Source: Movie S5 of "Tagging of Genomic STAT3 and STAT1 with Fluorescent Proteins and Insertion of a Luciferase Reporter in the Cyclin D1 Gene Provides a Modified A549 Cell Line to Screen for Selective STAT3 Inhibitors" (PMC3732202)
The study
The authors build a human lung carcinoma A549 line that reports endogenous STAT3, STAT1 and cyclin D1 promoter activity, for testing candidate STAT3 inhibitors in live cells. Cpd3, a small molecule known from earlier work to bind the STAT3 SH2 domain, is their example compound.

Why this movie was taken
To follow the growth and division of cells with and without Cpd3 for most of a day. The cells are wild-type A549, filmed by differential interference contrast (DIC) with a 20x/0.75 air objective; there is no fluorescent marker. Left panel: "Control". Right panel: "30µM Cpd3", pre-incubated with the compound for 1 h before filming and kept in it. The printed clock runs from 0 h 00 m to 18 h 45 m. The caption says images were acquired every 5 min; with 76 frames, the file appears to show one frame per 15 min. No scale bar is given.

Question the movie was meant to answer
Does Cpd3 affect the reproduction cycle of A549 cells, and if so, how and when?

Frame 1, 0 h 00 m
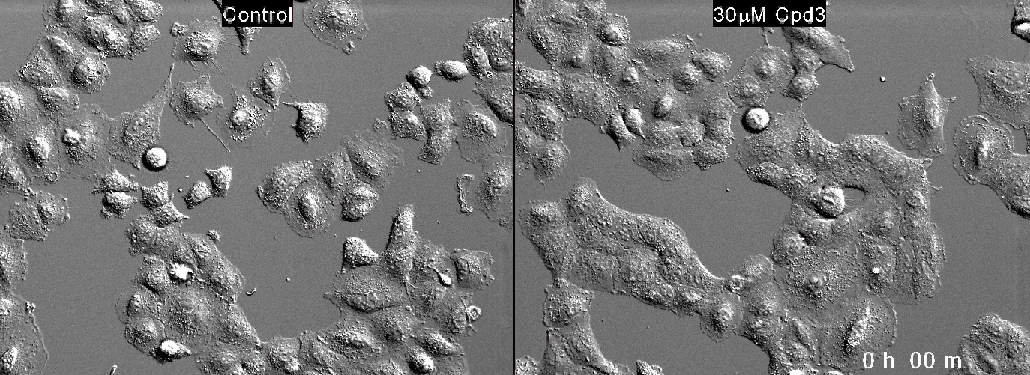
A549 lung carcinoma cells grow here as adherent epithelial islands, spread by thin lamellae and held to their neighbours, with open substrate left to colonise. To divide, a cell retracts, rounds up into mitosis, splits in two and respreads; DIC shows this well because rounding makes a thick, high-relief body. In other work, A549 cells double in roughly a day, so 18 h 45 m covers most of one cycle. STAT3 normally docks on activated receptors through its SH2 domain, is phosphorylated, dimerises and drives genes such as cyclin D1, which promotes passage from G1 into S. Cpd3 binds that domain. A purely G1 block should let cells already past it finish dividing before mitoses dwindle; a mitotic effect should instead leave rounded cells stalled.

Both populations are subconfluent and mostly in interphase, flat with raised nuclear regions. Each has a smooth, nearly spherical cell, probably mitotic, and a second cell in a treated island is rounded too, so an hour in Cpd3 has not obviously stripped the culture of rounded cells. Small, thick neighbouring control cells may be recent daughters. The treated islands look broader and flatter, but one frame cannot separate a drug effect from differences in seeding.

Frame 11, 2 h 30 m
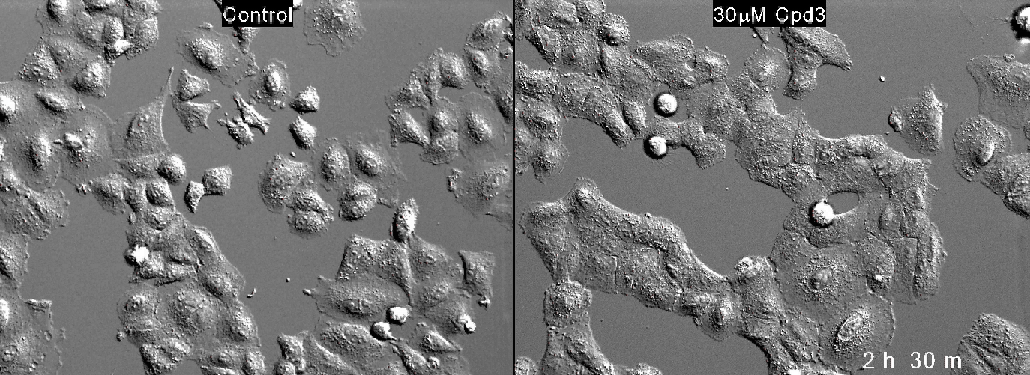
Control cells complete mitosis quickly, while treated cells enter it but mostly fail to leave. Several control cells retract to spheres held by thin fibres, cleave, and start respreading as paired daughters. One well-spread cell is round at 2 h 00 m and already two flattening daughters at 2 h 30 m.

In Cpd3, the smooth sphere present at the start cleaves by 0 h 44 m and its daughters flatten into the island, so cytokinesis is still possible. However, the cell beside the gap stays rounded throughout. Two more in the upper island, round by 0 h 30 m and 1 h 29 m, remain undivided at 2 h 30 m.

A G1 block through lost cyclin D1 would not hold cells here. Delay before anaphase, probably with the spindle checkpoint unsatisfied, fits better, and the cell that divided may already have passed that point. Without a chromosome or spindle marker, toxic rounding remains possible, as does an action independent of STAT3.

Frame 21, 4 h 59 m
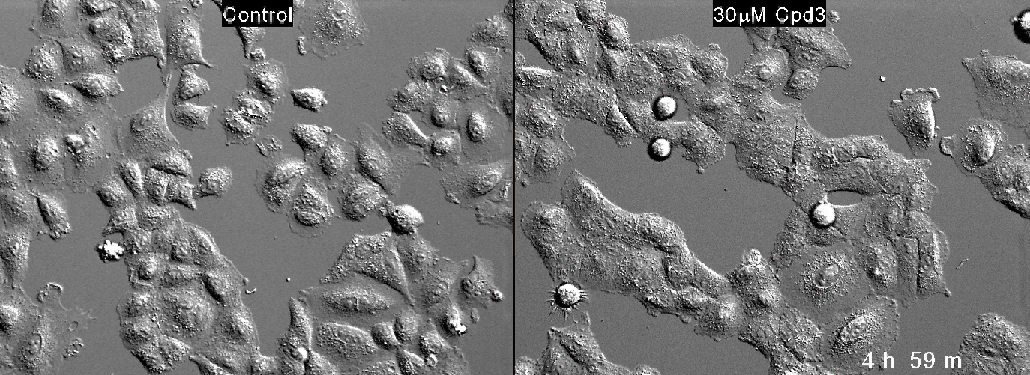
Cpd3-treated cells still enter mitosis but do not leave it, so rounded cells accumulate. The cell beside the gap and the two in the upper island remain single, smooth spheres, now held for roughly 3.5 to 5 h. A fourth cell, at the corner of the lower island, rounds by 4 h 30 m and at 4 h 59 m sits on radiating retraction fibres, a typical mitotic form. This entry after more than 5 h in the compound argues against a block in G2. It does not exclude a G1 block as well, because this cell could already have been in S or G2 when Cpd3 was added.

Control cells keep cycling: one at the lower edge is round at 3 h 15 m and appears as a flattening pair by 3 h 45 m, while earlier rounded cells respread and rejoin neighbours.

The held spheres neither bleb nor fragment, and most treated neighbours stay spread, so prolonged mitosis is likelier than general toxic rounding.

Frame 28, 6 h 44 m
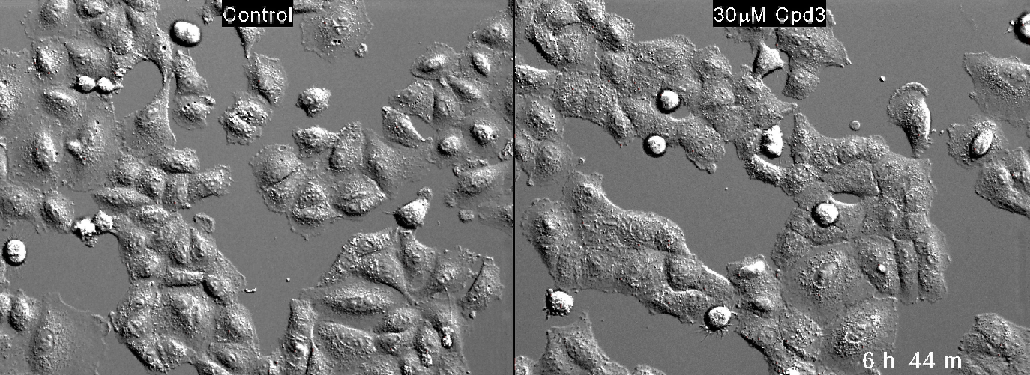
Cpd3-treated cells keep entering mitosis without leaving it, and one treated cell contracts violently in a different way. A fifth cell, at the tip of the lower island, pulls in from 5 h 30 m and is round on retraction fibres by 6 h 00 m, so entry continues about 6.5 h into treatment. The gap cell and the upper pair remain undivided, now held for roughly 5 to nearly 7 h. The corner cell, also undivided, has become lumpier, which may mean cortical blebbing.

The broad, flat cell on the bridge between the upper and right-hand islands is spread at 4 h 59 m and by 5 h 15 m a coarsely blebbing mass that pulls away from its neighbours. It draws into a compact oval by 6 h 15 m and is lumpy again by 6 h 44 m, without breaking into fragments. Early apoptosis or an abnormal, strongly blebbing rounding could both do this, and the movie does not yet tell which. A control cell also blebs throughout, so this contraction alone does not establish toxicity.

Control mitosis stays fast: the cell near the notch is round at 6 h 00 m, furrowed at 6 h 15 m and two daughters at 6 h 30 m, so cleavage takes minutes, and further controls round up.

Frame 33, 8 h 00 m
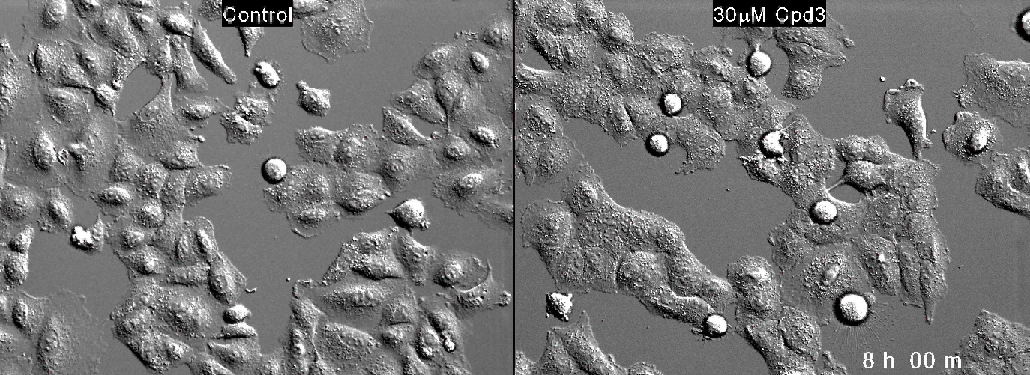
Cpd3-treated cells still round into mitosis more than 8 h after first exposure, so the route from late S phase or G2 into mitosis stays open while exit fails. A very broad cell at the lower edge of the right-hand island is flat at 7 h 00 m and a sphere by 7 h 15 m, anchored by long radiating retraction fibres. Its large size may mean high ploidy. Another cell, at the top of the field, draws in and is round by about 7 h 45 m. Both remain undivided, although too recently rounded to call arrested. The gap cell and upper pair are now held for about 6.5 to 8 h, and the tip cell for 2 h.

The corner cell, rounded for about 3.5 h, has an irregular, blebbing outline but stays whole and undivided. The bridge cell also persists as a single ragged body, so neither is clearly dead.

Control cells keep completing division: the far-left sphere is two daughters by 7 h 30 m, and a lower cell round at 7 h 00 m has cleaved by 7 h 45 m. Others round up, so vessel-wide imaging stress is an unlikely cause of the treated block.

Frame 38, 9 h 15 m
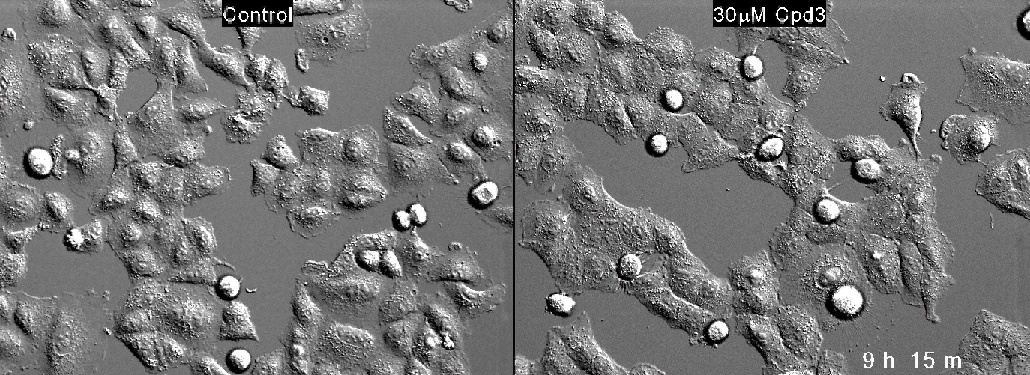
Cpd3-treated cells still enter mitosis about 10 h after first exposure, and none visibly divides over this interval. One in the lower island thickens and is round by 9 h 00 m to 9 h 15 m; another beside the small gap in the right-hand island rises from 8 h 30 m and is nearly round by 9 h 15 m. The giant cell, tip cell and top cell stay single after roughly 1.5 to more than 3 h, and the upper pair and gap cell for about 8 to 9 h. Sustained rounding implies a still-tense cortex, probably with anaphase withheld.

The corner cell regains a smooth sphere by 8 h 30 m, so its blebbing was reversible. The bridge cell, ragged since its abrupt contraction, also becomes a smooth oval by about 9 h 00 m, which argues that it survived.

Control cells show the normal timing: one island cell rounds by 8 h 14 m and is two daughters by 8 h 45 m, and a neighbour, spherical at 8 h 45 m, has split by 9 h 15 m. Late treated entrants were probably in S or G2 at drug addition, so a G1 block remains untested.

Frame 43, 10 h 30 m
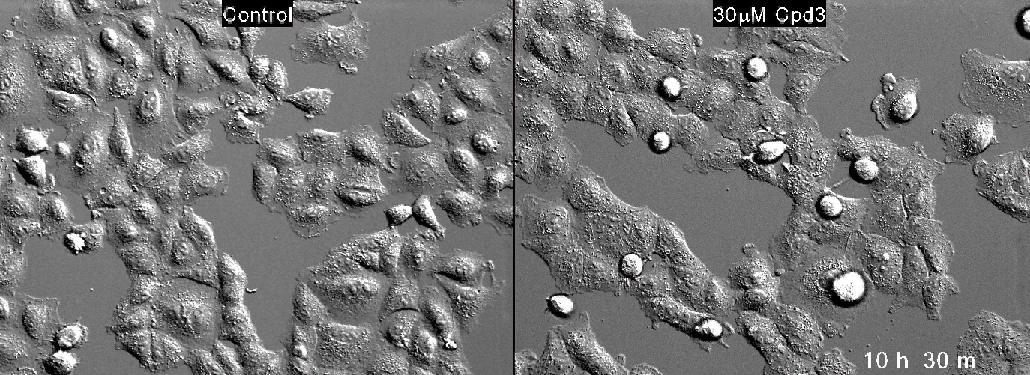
Cpd3-treated cells remain held in rounded mitosis while control cells pass through it. None of the roughly ten treated spheres visibly cleaves; the giant cell has now been round for over 3 h and the upper pair for about 9 to 10 h. The tip cell, round for about 4.5 h, becomes lower and elongated by 10 h 30 m without visible daughters. The bridge cell, the one that contracted with heavy blebbing at 5 h 15 m, also lengthens and turns angular. These changes could be early mitotic slippage, partial respreading or damage, and the bridge cell may never have been in mitosis. No treated cell clearly rounds anew, but 75 min is too short to say that entry has slowed.

At least five control cells divide. A flat cell at lower left is round at 10 h 00 m and split by 10 h 30 m. The far-left sphere, round for at least 45 min, cleaves by 10 h 15 m into knobbly daughters that begin respreading by 10 h 30 m. Such blebbing at division probably vents cortical tension, so blebs alone need not mean death.

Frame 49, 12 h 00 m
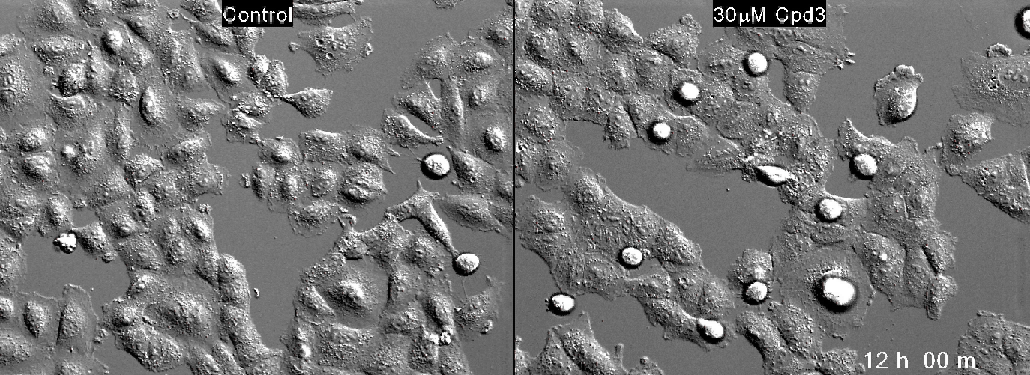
Cpd3-treated cells can still enter mitosis about 12 h after first exposure. A flat cell between the lower and right-hand islands thickens at 10 h 45 m, is spherical by 11 h 00 m and stays single on retraction fibres at 12 h 00 m. It probably began treatment in S or late G1, so any block at G1/S is not clearly preventing later entry, although its starting phase is unknown.

No treated sphere visibly cleaves: the giant cell has been held nearly 5 h and the upper pair about 11 h. The bridge cell instead stretches between adhesions and becomes spindle-shaped by 12 h 00 m without visible daughters. It is therefore still adhesive and contractile almost 7 h after its blebbing collapse, which speaks against simple apoptosis. Slippage out of an abnormal mitosis is possible, but neither its entry nor nuclear re-formation can be seen.

In the control, recently divided daughters flatten back into their islands by about 11 h 00 m, then two more cells round up between 11 h 45 m and 12 h 00 m.

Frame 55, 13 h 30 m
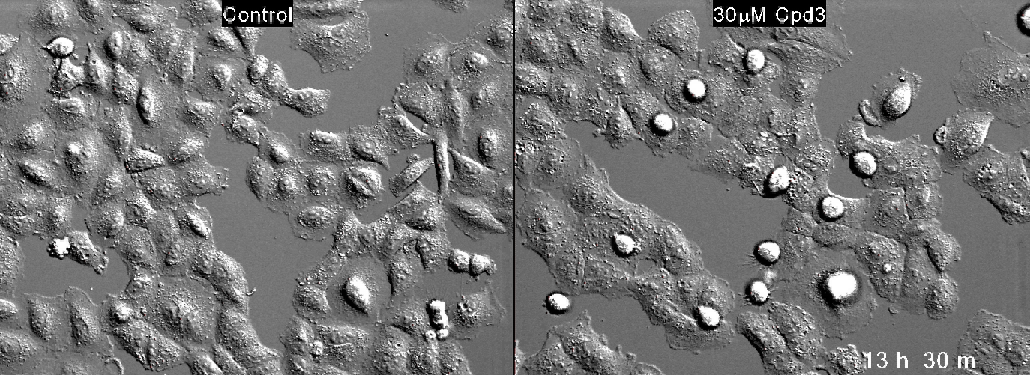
Cpd3-treated cells continue to enter mitosis about 14 h after first exposure, while visible exit remains blocked. Between the lower and right-hand islands, a flat cell beside an already held sphere thickens by 12 h 30 m, pulls in on retraction fibres and is round by 13 h 00 m; this new pair is two separate entries, not a division. Such late entry makes a complete G1 block less likely, although the cell may have been near or past G1/S at drug addition. The upper pair has now been held for roughly 12 to 13 h and the giant cell for over 6 h.

The spindle-shaped bridge cell shortens into a thick ovoid, and the tip cell alternates between rounded and drawn-out forms. These reversals suggest fluctuating adhesion or damage more than a completed exit from mitosis.

One control cell furrows by 12 h 15 m, and its daughters spread into elongated cells by 13 h 15 m. Another cleaves by 12 h 45 m, and a third apparently by 13 h 30 m.

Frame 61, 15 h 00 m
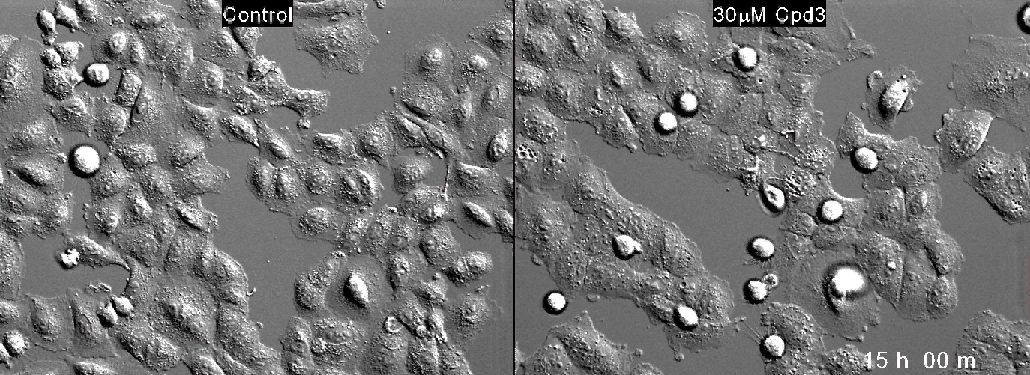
Cpd3-treated cells still enter mitosis almost 16 h after first exposure, and still none visibly divides. Below the lower gap, a flat cell pulls in by 14 h 30 m and is round on retraction fibres by 14 h 45 m to 15 h 00 m. If S and G2 ran at typical lengths, it was probably in G1 when Cpd3 arrived, further weakening a complete G1 block, though slowed S or G2 could also explain such late entry.

The upper pair, now held about 14 h, drift together but remain two separate arrested cells. The giant cell, round for over 7.5 h, now lies over a flat neighbour and shows a bulge along one side from 13 h 45 m. This may be the neighbour's nuclear region beneath it rather than a change in the arrested cell. The bridge cell shrinks to a smooth, dimpled ovoid, so it may be deteriorating. Neither shows daughters.

Control cells finish promptly: one at upper left cleaves by 14 h 15 m. Its neighbour, spherical at 14 h 15 m, and a lower cell round by then have both split by 14 h 45 m, while two more have newly rounded.

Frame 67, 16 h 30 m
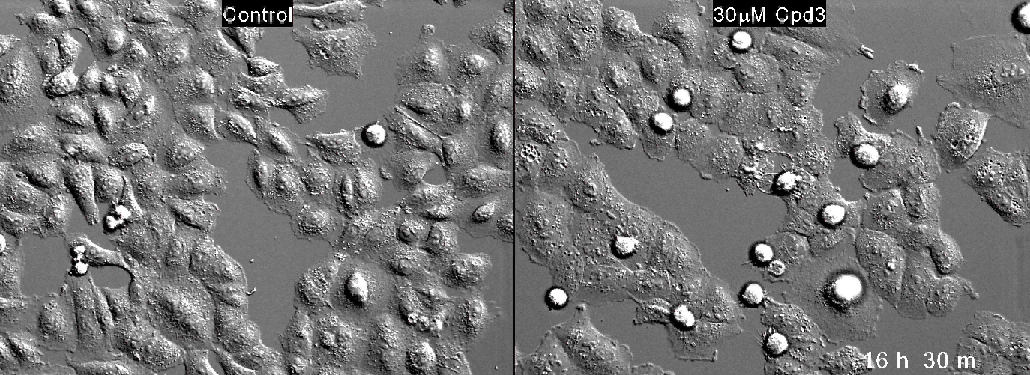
Cpd3-treated cells stay locked in mitosis: roughly fourteen rounded cells persist and none visibly cleaves. The upper pair has now been held for about 15 to 16 h, and the most recent entrant, round since about 14 h 45 m, is still a single sphere. No treated cell clearly rounds anew, but 90 min is too short to infer that entry has stopped.

The giant cell again shows an even outline by 16 h 15 m to 16 h 30 m, after more than 9 h, so the bulge beside it marked no lasting deterioration or slippage. The bridge cell instead elongates, then draws up into a lumpy, irregular body by 16 h 15 m to 16 h 30 m. It is probably blebbing, perhaps dying, without visible daughters.

Control cells show how fast exit should be. A large sphere at 15 h 15 m is two blebbing daughters at 15 h 30 m, which respread by 16 h 15 m. Its upper neighbour elongates and splits over the same minutes, and a third cell, round by 15 h 45 m to 16 h 00 m, is apparently cleaving at 16 h 30 m, as another newly rounds beside the open gap.

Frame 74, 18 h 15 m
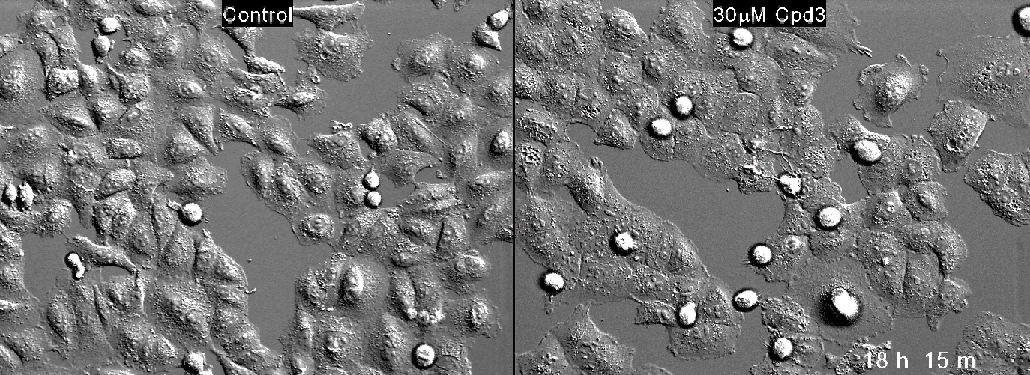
Cpd3-treated cells still neither divide nor visibly leave mitosis, and none has clearly newly rounded since about 14 h 45 m. The same roughly fourteen rounded cells persist, with the upper pair held for about 17 h. The giant cell, round for about 11 h, becomes uneven by 18 h 15 m.

Most treated cells remain flat after more than 19 h in the compound. Nine typical entries came in the first 12 h but only two in the next 6 h, while control divisions did not thin: I count about 25 and then about 16 over the same periods. If mitotic arrest were the only effect, more treated cells should have rounded by now, so a slowdown before mitosis, perhaps in G1 through reduced cyclin D1, probably acts as well. A complete G1 block does not fit the late entries, but a partial one does, though these treated numbers are small.

Control entry and exit remain brisk. The cell beside the gap furrows by 17 h 00 m, is two daughters by 17 h 15 m and starts to respread by 17 h 45 m. Four others, round by 17 h 30 m, become paired daughters by 18 h 15 m, while further cells round up.

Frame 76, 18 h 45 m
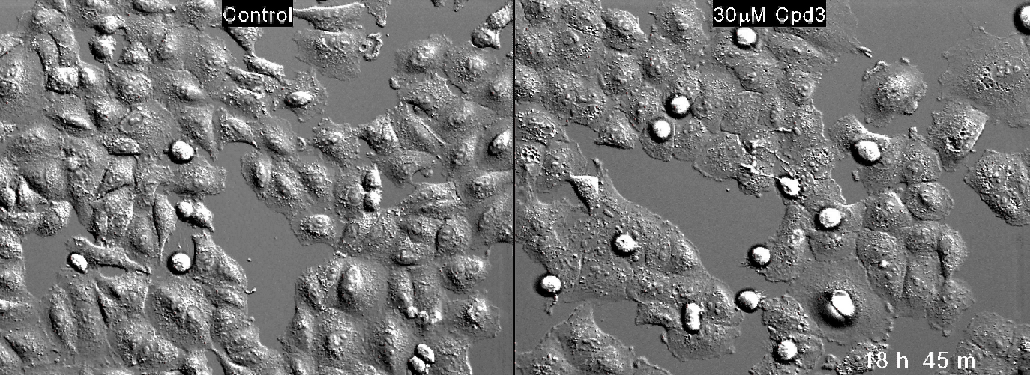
Cpd3-treated cells end the movie still blocked in mitosis, with the upper pair held for about 17 to 18 h, while control cells pass through in about an hour or less. At the upper edge of the lower island, a flat treated cell contracts into a thick, angular body by 18 h 30 m. If it is starting to round, entry persists almost 20 h into treatment, but it is not yet spherical. The giant cell develops a crease and the tip cell lengthens into a rod. Neither yields separate daughters, so failed cleavage, slippage and damage remain open.

The lower control cell is spherical with a central band, possibly its metaphase plate, at 18 h 15 m, and is two daughters by 18 h 45 m. Another cleaves by 18 h 30 m, and two more round up.

Overall, Cpd3 mainly blocks mitotic exit, perhaps with slower entry. Low cyclin D1 alone would not explain this. Spindle disruption could, either off-target or through the role reported elsewhere for STAT3 in organising centrosomes without transcription (PMC5424153).

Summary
A549 cells spread as adherent islands, round up for mitosis, cleave, then respread as two daughters. Control cells repeat this at least 40 times in view, usually passing from sphere to daughters within 15 to 60 min (for example, round at 6 h 00 m and two cells at 6 h 30 m), and their progeny make the islands more crowded.

In Cpd3, a cell already spherical at the start divides by 0 h 44 m, but I see no clear division afterwards. Cells still enter mitosis, pulling in on retraction fibres, with the last clear entry by about 14 h 45 m. They then stay single, so rounded cells accumulate to about fourteen. The upper pair, round by 0 h 30 m and 1 h 29 m, remain so at 18 h 45 m. One flat cell on the bridge between islands collapses with heavy blebbing at 5 h 15 m. It looks apoptotic at first but stays whole, smooths, becomes spindle-shaped at 12 h 00 m and ends as a lumpy body, so its fate is unclear.

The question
Yes: Cpd3 disrupts the cycle, and the movie shows clearly that it acts at mitosis. Treated cells round normally but fail to cleave, an effect visible within about 2 to 3 h of first exposure. The spheres at 6 h 44 m, 10 h 30 m, 15 h 00 m and 18 h 45 m show this against paired control daughters.

How it acts is answered only in part. Probably anaphase is withheld, but DIC shows neither chromosomes nor spindle. Slower entry through reduced cyclin D1 is possible: many treated cells never round, and entries fall from nine in the first 12 h to two afterwards while control divisions continue. The numbers are small, so it is unproven. The movie cannot show whether the arrest depends on STAT3, and it follows one field per condition.

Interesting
Arrested cells survive unusually long. Several hold for 10 to 18 h, and the corner cell blebs for about 3 h and then regains a smooth sphere, suggesting a durable checkpoint with a fluctuating cortex. The persistence is clear, the cause uncertain. Histone, cyclin B1 and caspase reporters would separate arrest, slippage and death; MPS1 inhibition should release a checkpoint arrest.

Some flat treated cells develop clusters of vacuole-like pits, seen at 15 h 00 m and 18 h 45 m beside the bridge cell and in cells bordering open substrate. This could be endolysosomal swelling or drug stress, separate from mitosis. I am moderately sure of the pits, unsure of their cause; few cells show them. LysoTracker and lipid dyes, with dose and washout, would test it.

The arrest resembles spindle poisoning. Another inhibitor, picropodophyllin, arrests A549 cells in mitosis independently of its nominal target, apparently through microtubules (PMC4226690). Cpd3 was reported to need 447 µM to half-block STAT3 peptide binding and 91 µM to half-block STAT3 phosphorylation (PMC2653189), so an off-target action at 30 µM is plausible. However, STAT3 itself is reported to support centrosome clustering through stathmin and PLK1, without transcription (PMC5424153). I am fairly confident in the resemblance, but not in the target. Spindle staining, purified tubulin polymerisation and Cpd3 treatment of STAT3-null cells would separate these; FUCCI with EdU would test additional G1 slowing.

